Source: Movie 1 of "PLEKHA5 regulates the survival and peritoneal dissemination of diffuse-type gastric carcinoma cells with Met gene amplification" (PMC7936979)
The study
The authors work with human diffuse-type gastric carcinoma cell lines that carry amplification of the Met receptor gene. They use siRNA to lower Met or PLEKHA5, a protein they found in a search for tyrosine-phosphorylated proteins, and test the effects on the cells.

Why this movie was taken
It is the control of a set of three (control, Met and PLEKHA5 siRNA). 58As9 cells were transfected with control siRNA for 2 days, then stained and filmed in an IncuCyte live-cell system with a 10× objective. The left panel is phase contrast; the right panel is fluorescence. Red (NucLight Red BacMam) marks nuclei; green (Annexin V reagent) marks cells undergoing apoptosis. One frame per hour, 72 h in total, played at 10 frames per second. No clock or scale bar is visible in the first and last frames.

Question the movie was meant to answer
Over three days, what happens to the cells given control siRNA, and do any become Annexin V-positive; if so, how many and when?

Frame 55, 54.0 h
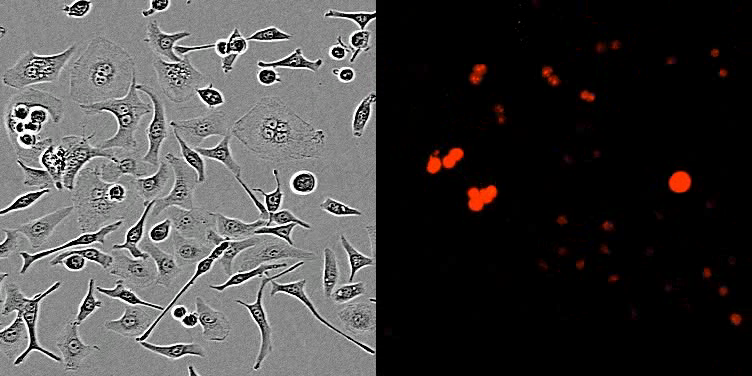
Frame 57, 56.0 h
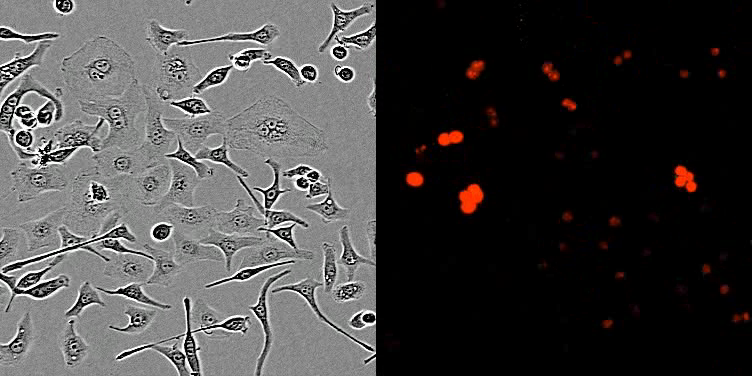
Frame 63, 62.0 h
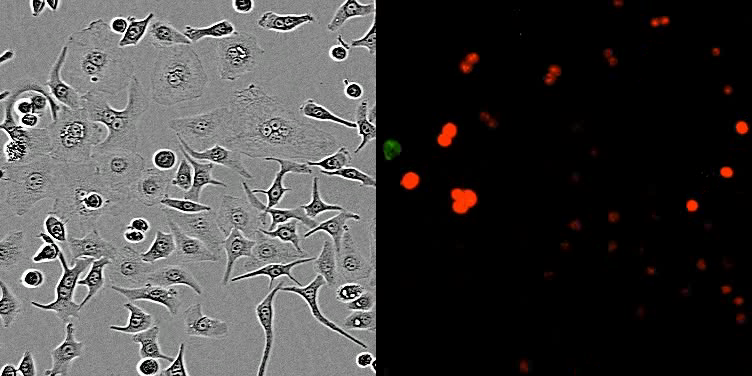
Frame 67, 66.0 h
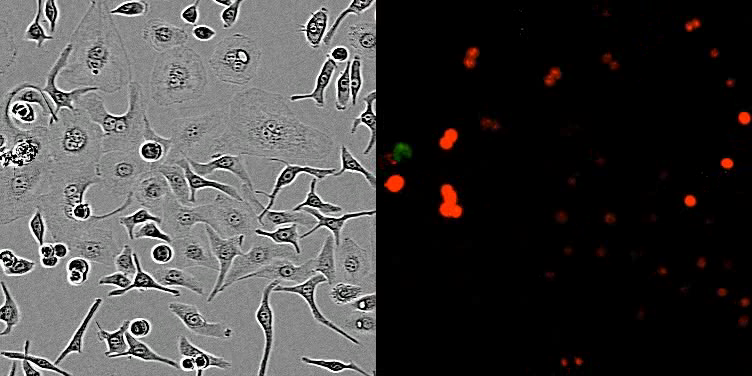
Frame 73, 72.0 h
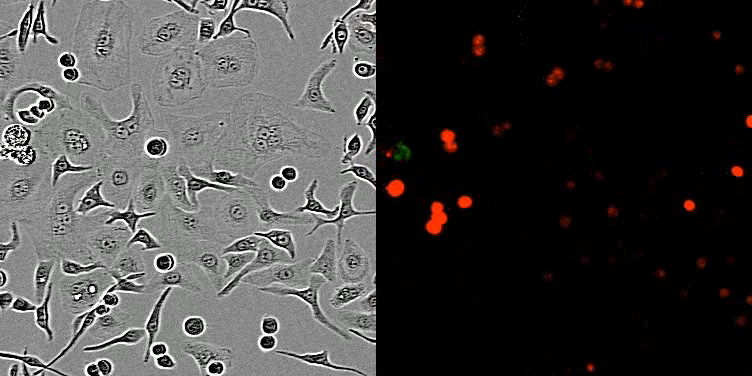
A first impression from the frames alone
Complete four-way division yields viable single-nucleus daughters, a possible route to lower ploidy. Seen: the cell formed by a merger at 22 h rounds by 52 h and makes four compact nuclei in four cells by 55-56 h. They separate by 59 h, and three remain as separate bright single-nucleus cells to 72 h, about 16 h later, with no Annexin V. Other multipolar attempts largely collapsed back into multinucleate cells. Inference: complete furrowing could turn one polyploid cell into four smaller-genome cells, some of which may be viable. Established: multipolar division usually distributes chromosomes unequally and its progeny often die. The short-term survival is notable, but long-term viability is untested.

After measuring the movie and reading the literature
Double-nucleus cancer cell splits cleanly into four
In one of five abnormal multi-way divisions noticed in this movie, a stomach-cancer cell that had become double-nucleated when its two daughters rejoined later split in one step into four single-nucleus cells; the three that stayed in view looked alive about 17 hours later, but their DNA and further division were never tested.

What cannot be tested here comes first: spindle poles, DNA per daughter, and whether the daughters divide again. The finding is one cell, one of five multipolar-looking divisions noticed by eye in Movie 1, and none in Movies 2 and 3, which have few divisions and some bad frames.

A cell that fails to separate after mitosis has twice the chromosomes and centrosomes, and its next mitosis often pulls in more than two directions. The bright cell at the right divides normally at frames 19-20. Its daughters are still joined by a thread at frames 21-22, and at frame 23 they are one body with two nuclei: late failure of cytokinesis between sisters. It stays binucleate for about 30 h and rounds at 52-54 h. The red disc is 1.7 times the area of the previous mitosis (380 against 225 px), as expected for doubled volume. One hour later there are four nuclei, separated by 58-59 h. Hidden successive bipolar divisions do not fit one hour. One daughter leaves the field; three remain single-nucleus cells without Annexin V signal, while the same channel detects the movie's one positive cell. The observation is confirmed.

The interpretation is only partly supported. Daughter nuclei (94-105 px) resemble the first-mitosis sisters (90-112 px), so this is at most a rough return to the original level; the red label is saturated and cannot weigh DNA. About 17 h alive is half of the preceding 33-h interval. Two of the three nuclei shrank (to 91 and 87 px) and one grew, while a single-nucleus-looking product of another multipolar division enlarged; there is no matched bipolar control. A tetrapolar spindle is the best account, and two parallel bipolar spindles are not excluded.

The other four divisions were all incomplete: one giant multinucleate cell, one pair of binucleate cells, and two that gave a multinucleate cell plus one apparently single-nucleus cell. Complete separation is thus the exception, but release of single-nucleus products is not unique to it.

The source paper uses these movies only for apoptosis. Fig. 3C stills skip the event, Fig. 3D-E gives bulk cell-cycle fractions, and Figs 1H and 4B are single-time morphology. Its supplement shows p53 is inactivated in 58As9, and p53 abnormality favours multipolar mitosis of tetraploid cells. Multipolar division after doubling, frequent re-fusion and occasional surviving daughters are documented in much larger numbers in HCT116, with related work in other lines. What remains new is only the sighting in this cell line.

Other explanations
1. Two successive bipolar divisions between frames: about 1%. One disc at frame 55, four nuclei at frame 56; previous mitosis 36 frames earlier.
2. Two independent bipolar spindles in one cytoplasm giving balanced sets: about 10%, not excluded. Similar daughter areas fit; the single round disc does not discriminate.
3. Two overlapping cells imitating a binucleate cell: about 2%. Paired in one cell body for about 30 h, then one round mitotic disc.
4. Fusion of unrelated cells: about 1%. The nuclei are daughters of one mitosis, joined by a visible bridge.
5. Apoptotic or mitotic-catastrophe fragmentation: about 1%. Daughters spread and move, Annexin V-negative.
6. Display saturation: does not explain four phase-visible bodies, but limits all size claims.

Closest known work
Nearest: PMC13267767 (opened), 158 live-imaged HCT116 lineages after whole-genome doubling. Same: multipolar segregation (including tetrapolar), frequent re-fusion of daughters, and some viable daughters (30.1% / 20.2% of multipolar events in proliferative / non-proliferative lineages). Differs: next-division fate and H2B share measured. What is left as new is only the sighting in 58As9.
PMC6721694 (opened): MGC-803 and MCF-7; cytokinesis failure or fusion then multipolar division, also without heat; cites 97% of binucleate HeLa cells forming tri-/tetrapolar spindles that produce three or four daughters. Differs: other lines, heat stress.
PMC3208627 (opened): p53 abnormality increases multipolar mitosis of tetraploid cells; discusses rare surviving progeny. Differs: cells and design.
PMC13325660 (opened): viable spontaneous, mainly tripolar mitosis, clones expanded and sequenced (MCF10A).
PMC2289843 (opened): near-random segregation; 10/21 tetrasomic/tetrapolar mitoses gave nullisomy in at least one daughter. Differs: mainly fixed-cell FISH, survival not tested.
Found by search, not opened: PMC5355243, PMC4891019 (asbestos, binucleation then multipolar mitosis), PMC11199982 (review naming multipolar mitosis as ploidy reversal).

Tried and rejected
Red intensity as DNA: rejected (transient BacMam label, saturated display). Equal daughter areas as proof of balanced segregation: rejected (insensitive). Matched bipolar growth control: tried by automatic tracking, linked the wrong cells and lost them, and daughter 'B' was mislinked; a check listings used for daughters instead, so nuclear shrinkage in two of three has no matched bipolar control. First reader's contrast that other attempts 'largely collapsed': partly right. Of the other 4 multipolar-looking divisions, 1 unlabelled cell (frames 38-41) collapsed to one giant multinucleate cell; 1 top cell (frames 38-41) made three or four lobes and ended as two binucleate cells; 2 bright left cells (frames 43-51) each gave a multinucleate cell plus one apparently single-nucleus cell present to frame 73, one of which sat on its sister until about frame 72. So 0 of 4 others was complete, but 2 of 4 released a single-nucleus-looking cell.

